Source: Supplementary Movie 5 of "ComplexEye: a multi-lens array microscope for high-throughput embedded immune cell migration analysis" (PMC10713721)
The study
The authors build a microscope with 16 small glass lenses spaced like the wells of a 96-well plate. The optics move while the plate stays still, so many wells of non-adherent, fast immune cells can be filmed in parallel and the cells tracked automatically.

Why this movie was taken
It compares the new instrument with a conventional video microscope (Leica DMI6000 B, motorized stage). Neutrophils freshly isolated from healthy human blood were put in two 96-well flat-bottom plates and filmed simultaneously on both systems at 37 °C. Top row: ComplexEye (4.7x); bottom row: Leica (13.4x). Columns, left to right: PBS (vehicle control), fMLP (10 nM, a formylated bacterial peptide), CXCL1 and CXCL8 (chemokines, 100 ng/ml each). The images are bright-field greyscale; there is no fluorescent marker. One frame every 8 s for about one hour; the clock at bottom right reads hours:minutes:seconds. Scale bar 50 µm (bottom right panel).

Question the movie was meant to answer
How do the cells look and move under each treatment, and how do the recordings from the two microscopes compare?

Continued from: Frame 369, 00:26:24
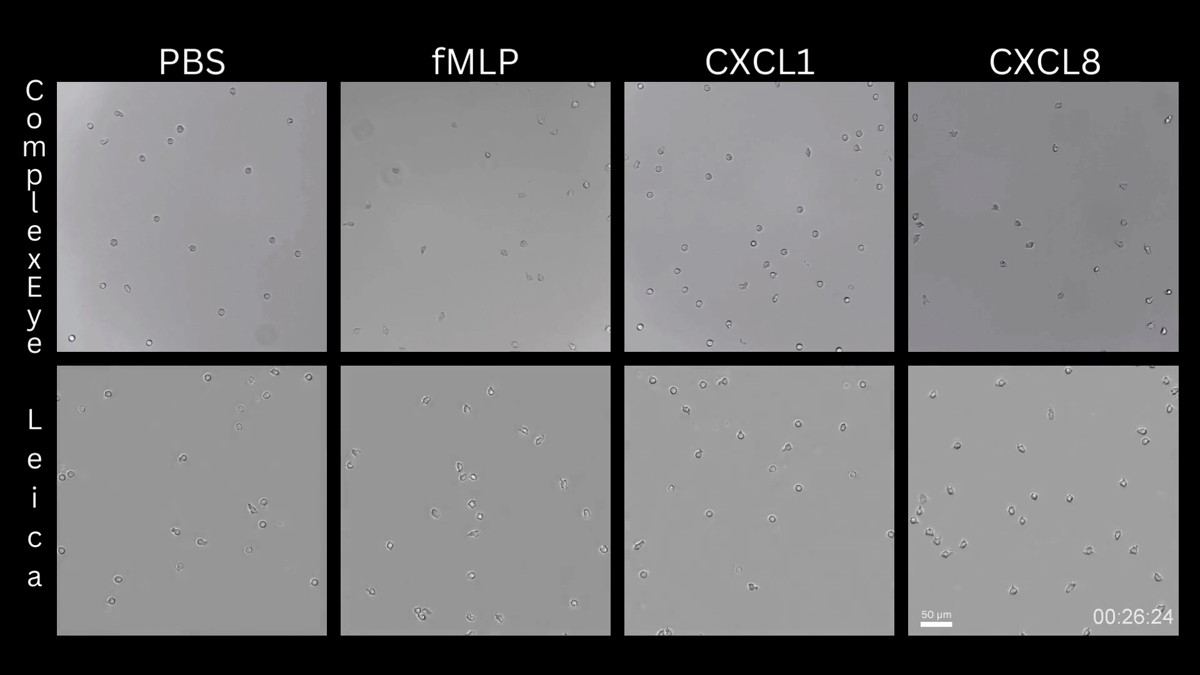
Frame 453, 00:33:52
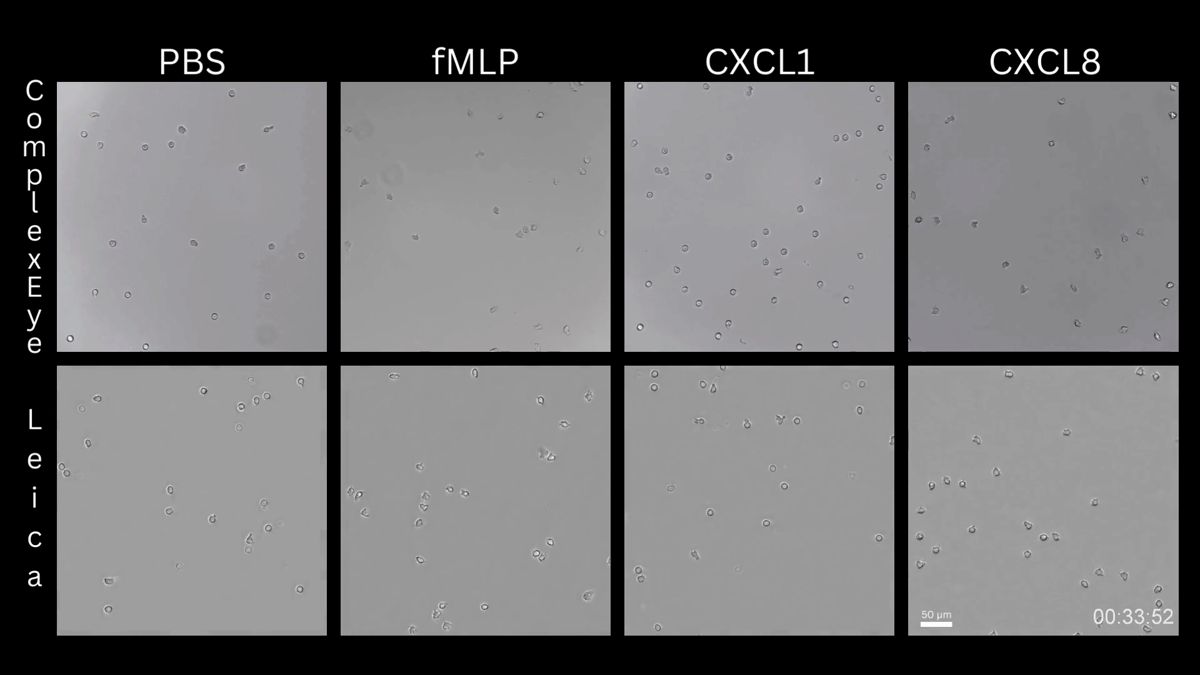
Unstimulated neutrophils are still setting their own course. In Leica PBS, two cells converge from about 115 to 35 µm apart; one covers most of its 50 µm late, after creeping for several minutes, so its front probably strengthened from within. Another enters the field, crawls past a fixed faint ring and covers about 65 µm in five minutes, re-aiming without stalling. An irregular cell slowly works past its round neighbours, about 50 µm at 6–7 µm/min, as if adhesion or contact were slowing it.

A long-resident PBS cell, until now visible only as a faint ring because background subtraction cancels what stays still, stirs without any neighbour arriving: it becomes lobed within about a minute, shifts some 7–8 µm and comes back. It probably tried a front while still held at its site.

In Leica fMLP the central chain breaks up and new groups form, while the loose CXCL8 line also dissolves, both favouring chance encounters over lasting relay. On both systems CXCL8 cells have moved about 40 µm and fMLP cells 60 µm, against 8–15 µm in PBS and less in CXCL1, with no obvious loss of response after half an hour.

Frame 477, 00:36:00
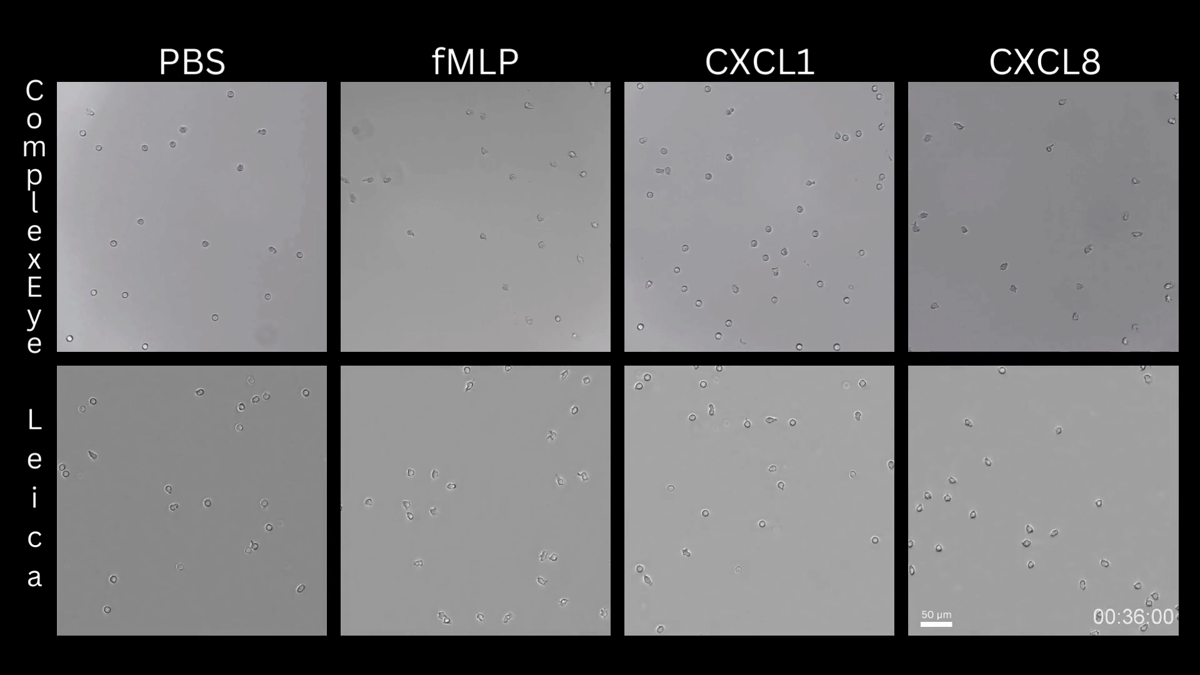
The PBS neutrophils show that polarity can switch on, drive a short run and switch off without added ligand. In the Leica well, one cell becomes two-lobed, elongates, covers about 25 µm in roughly 90 s, then rounds up and stops, as if its Rac-driven front had been lost. Another stretches and advances about 20 µm, still polarised. The irregular cell creeps until it overlaps a faint ring, probably a resident cell dimmed by background subtraction; whether it climbs over or only touches, I can't tell.

fMLP still disperses cells: the lower Leica cluster spreads and the ComplexEye trio comes apart. CXCL8 cells typically move about 15 µm on both systems, against 3 µm in PBS, and one Leica cell about 30 µm.

Leica CXCL1 cells stretch locally, while at least five of its round cells shift together by about 7 µm in one direction. Other resident cells in the same field do not move at all, so this is not the stage: the round cells are probably only loosely attached and are being carried by slow flow in the medium. In ComplexEye most CXCL1 and PBS cells hold position, although one CXCL1 cell runs about 45 µm and one PBS cell about 20 µm.

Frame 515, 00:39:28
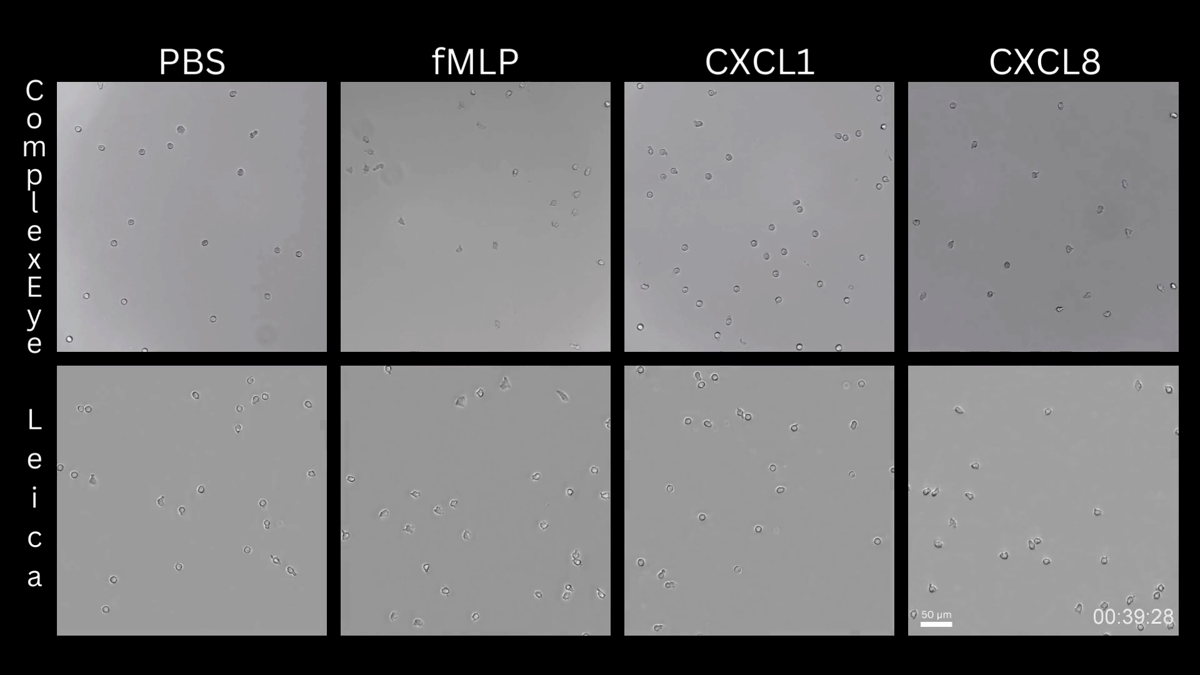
Unstimulated neutrophils are restarting after pauses and crawling past neighbours without being held. In Leica PBS, the irregular cell that overlapped a resident cell, seen as a faint ring, pulls off and travels about 40 µm, leaving it in place, so contact here did not become engulfment. A cell some 100 µm away rounds up, re-elongates after about 90 s and advances roughly 30 µm, bringing the two to about 30 µm apart. A third compacts, then moves about 35 µm behind a broadened front. Rac-driven fronts were probably lost and rebuilt, leaving the motility machinery reusable.

Two other resident PBS cells brighten or dim in place with no cell seen arriving or leaving. Because background subtraction hides a cell that keeps still, this probably reports small shape changes or shifts of cells held at their sites.

In Leica CXCL1, a stretched cell closes on a neighbour within about a minute and they stay together. Leica fMLP cells disperse and regroup again. On both systems fMLP cells move about 40 µm and CXCL8 cells about 25 µm, while most PBS and CXCL1 cells stay near their places.

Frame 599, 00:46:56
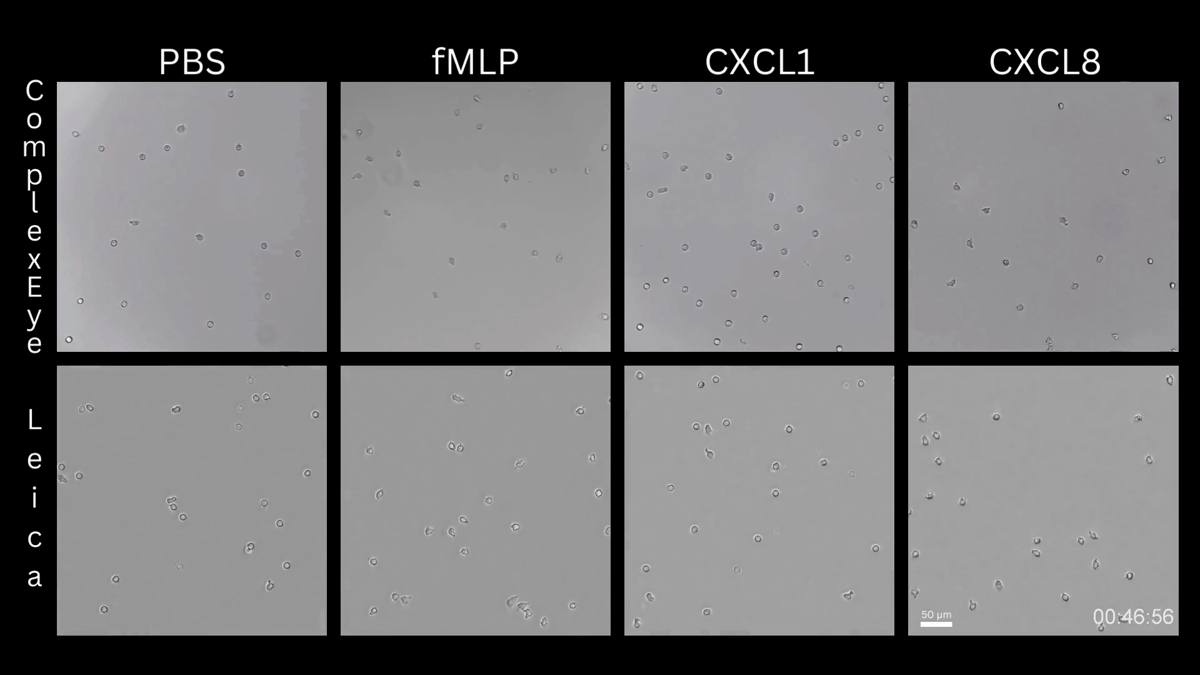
CXCL8 neutrophils are sustaining long crawls through slow, continuous steering. In the ComplexEye well, one cell turns away from its neighbour, then holds a nearly straight course, ending about 100 µm from its start in 448 s. Another covers a similar net distance but slows near the end, and a third creeps 60 µm at a steady 8 µm/min. The typical cell ends nearly 60 µm away there and 45 µm away on Leica, about ten times the PBS distance. The Rac-actin front probably persists and is re-aimed, with myosin II retracting the rear.

The response remains uneven: one compact cell stays fixed throughout, while another pauses for about 2.5 minutes and restarts. Two cells converge, nearly touch and part, so contact does not trap them. Headings differ, still arguing against a shared gradient.

In Leica fMLP, several cells gather into a new chain near the lower edge. A few Leica PBS cells also travel 40–50 µm and cluster, so that background persists, whereas most ComplexEye PBS and many CXCL1 cells hold position.

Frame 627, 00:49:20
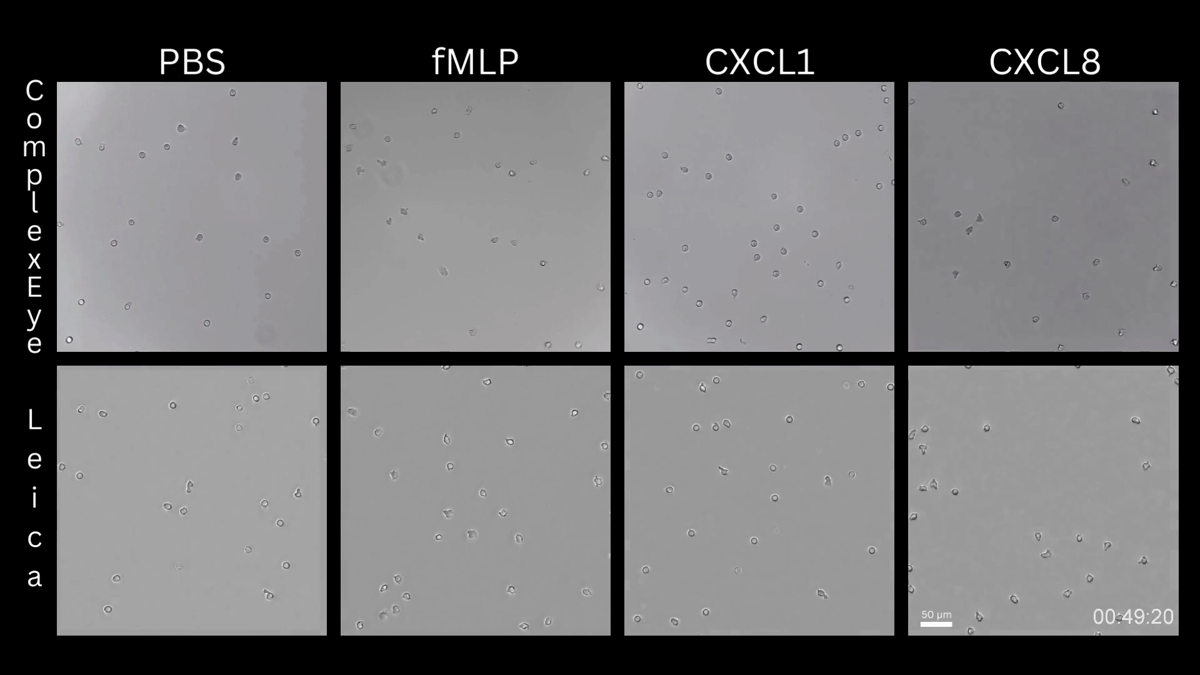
Neutrophils that met in the last interval are dispersing, with and without ligand. In Leica fMLP, the chain near the lower edge stretches and breaks up within about 90 s, while a looser group forms beside it. In Leica PBS, a touching central pair separates to about 45 µm, one cell drawn out behind an advancing front. These contacts are therefore transient, with little adhesion or lasting relay holding the cells.

Another Leica PBS cell changes from compact to branched and creeps about 35 µm, roughly 14 µm/min, probably as competing Rac-driven protrusions resolve into one direction. Two others lose their extensions and round up almost in place. A resident cell that had been leaning a few micrometres off its usual spot draws back onto it and abruptly becomes a faint ring, because background subtraction cancels a cell at its habitual position. It was probably still tethered there, so its disappearance needs no lysis.

ComplexEye CXCL8 cells converge into a loose trio, while one compact neighbour stays fixed. Most PBS and CXCL1 cells there still hold position.

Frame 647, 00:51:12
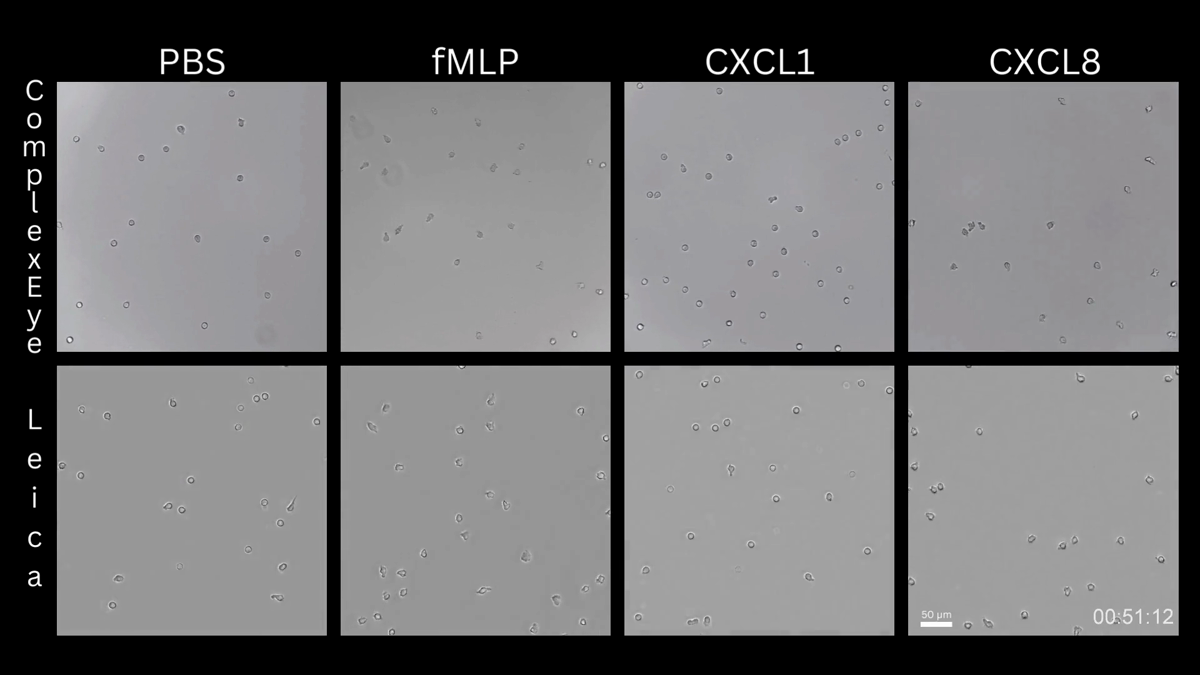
CXCL8 neutrophils are now making close contact mainly because one cell crawls to the others. In the ComplexEye trio, one member advances about 30 µm while its two neighbours move less. The three form a touching row within about 80 s and remain so to the end. Chance encounter still suffices, though such unequal movement would also fit a local signal from the neighbours. A separate cell stretches, then shortens within 16 s with little net travel, probably as myosin II pulls in an end. The compact cell nearby stays fixed.

fMLP keeps reshuffling cells: Leica's loose lower group opens out and central neighbours rearrange. In Leica CXCL1, one cell crawls about 33 µm, near 18 µm/min, between round cells that keep their places or drift by a few micrometres. A resident cell there is visible only as a faint ring, as expected for one that background subtraction cancels, so it gives no sign of death.

Leica PBS is quieter, mostly 20 µm or less. ComplexEye PBS stays largely fixed, except one cell moving about 30 µm.

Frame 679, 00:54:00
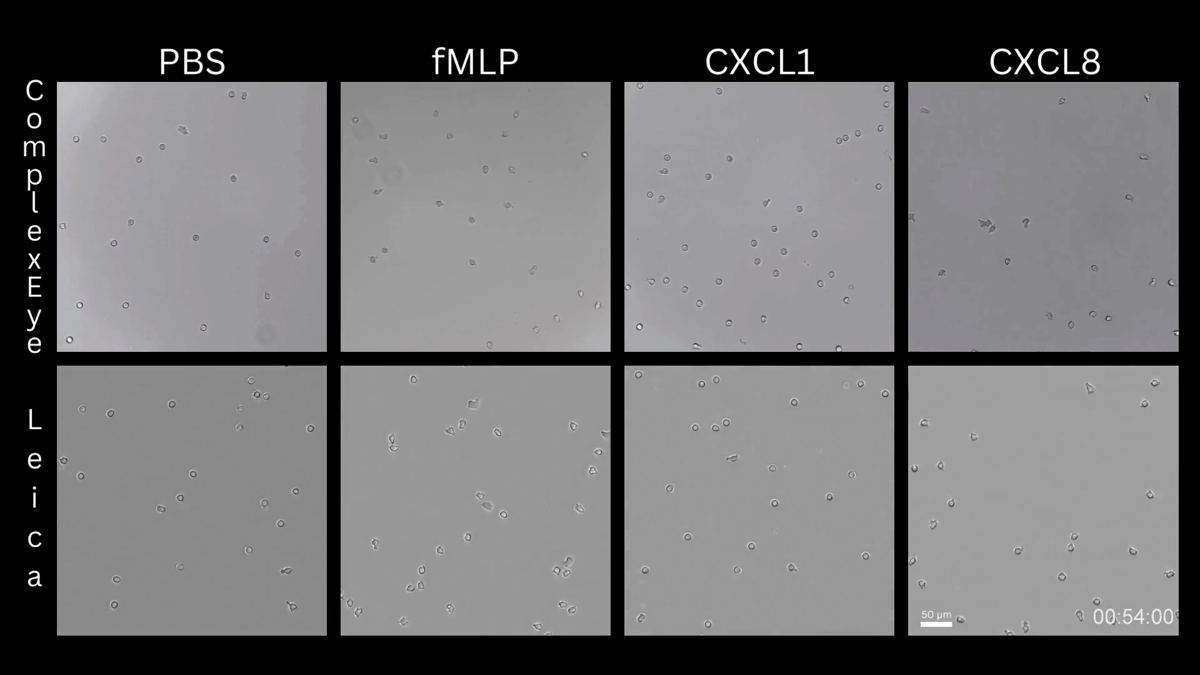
CXCL8 neutrophils are forming and leaving groups by individual crawling. In the ComplexEye well, the trio shifts yet stays bunched for most of the interval, while a fourth cell travels nearly 40 µm toward it, roughly 14 µm/min, halving the gap. That makes a local signal between cells, perhaps LTB4, somewhat more plausible, but one approach could still be chance. In Leica CXCL8, where the typical cell moves about 24 µm against 4 µm in PBS, a touching pair separates to about 60 µm, so contact does not generally hold cells together.

Leica fMLP cells again dissolve one lower group and form another elsewhere. In Leica PBS, the tailed cell shortens within 32 s, probably by myosin II contraction, then creeps about 20 µm. One resident cell there sharpens and fades again in place within about two minutes; since background subtraction hides it when it keeps still, it probably changed shape or shifted by a few micrometres and settled back.

Most ComplexEye PBS and CXCL1 cells stay put, although one PBS cell travels about 45 µm toward a neighbour.

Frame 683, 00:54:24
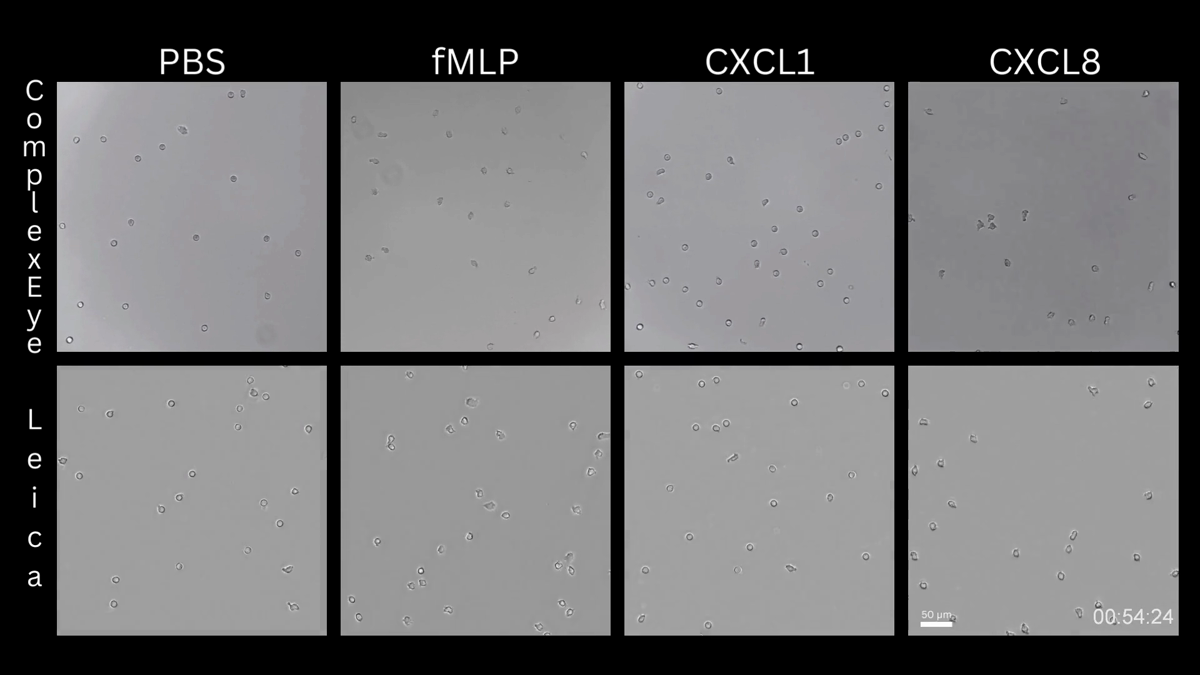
CXCL8 neutrophils in the ComplexEye trio are loosening their contacts: the tight clump opens within about 8 s into three distinguishable outlines that stay close together. The fourth cell, which had been approaching, shifts only about 10 µm (if the scale bar applies there), mostly sideways, and the gap hardly changes. A cell steered by a signal from the trio would probably have kept closing in, so this slightly weakens my LTB4 suggestion, though 24 s is too short to exclude it.

fMLP cells keep making small steps on separate axes. In Leica, a close central pair spreads from roughly 15 to 25 µm apart, again without lasting adhesion. In Leica PBS, one irregular cell becomes rounder almost in place, probably withdrawing a protrusion, while the two-lobed cell stays polarised without travelling. ComplexEye PBS and CXCL1 cells remain essentially fixed.

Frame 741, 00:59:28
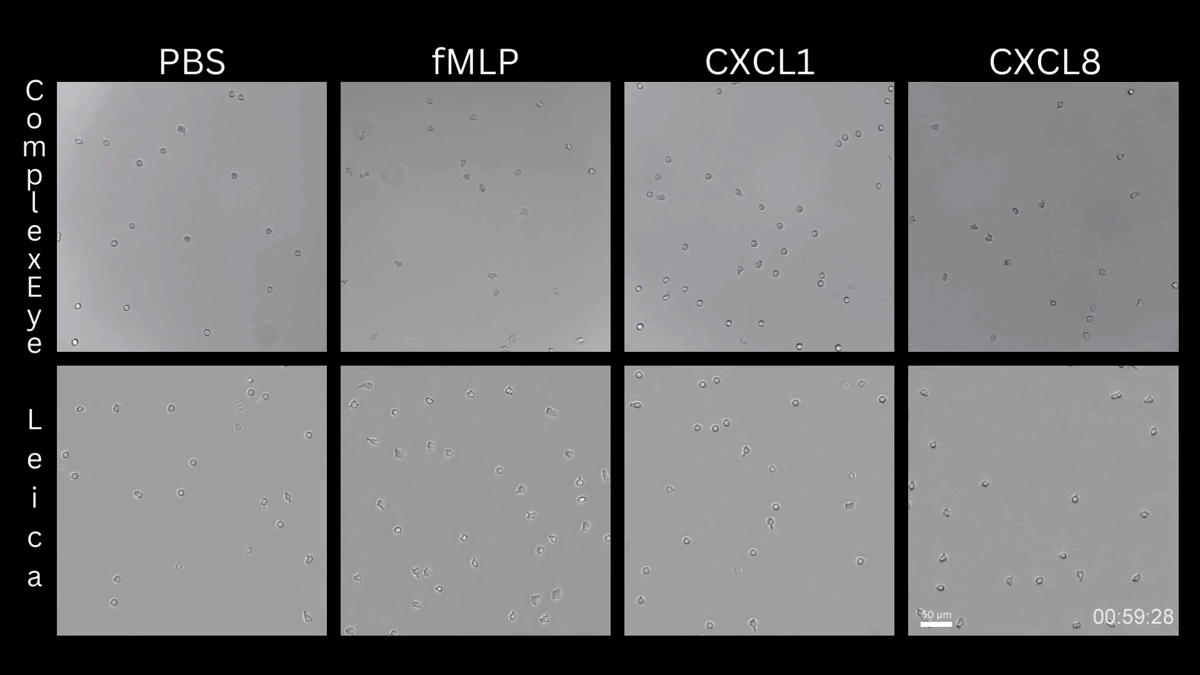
CXCL8 neutrophils in the ComplexEye trio disperse. Within about a minute the clump opens into a chain; one member then crawls roughly 40 µm, while the other two stay nearby. The fourth cell moves away rather than joining, which weakens my LTB4 suggestion further. The compact cell that had stayed fixed leaves its spot by nearly 20 µm and is back within about three minutes, so it can crawl but seems held at its site. A separate row also bunches, then one cell leaves. Fronts are probably still being re-aimed independently. All wells except Leica CXCL8 show unchanged outlines over the final minute because images are repeated, not because cells arrest.

fMLP cells rearrange almost completely on both systems, and CXCL8 cells still typically move about 30 µm, so motility lasts the hour. In ComplexEye, PBS stays largely fixed and most CXCL1 cells hold position, although two CXCL1 cells crawl 40–55 µm: a minority response.

In Leica CXCL1, one cell travels about 80 µm to a round neighbour, while several round cells drift together past fixed ones, probably carried by the medium. A few Leica PBS cells still move 30–45 µm. Both systems therefore separate fMLP and CXCL8 from PBS, and neither separates CXCL1.

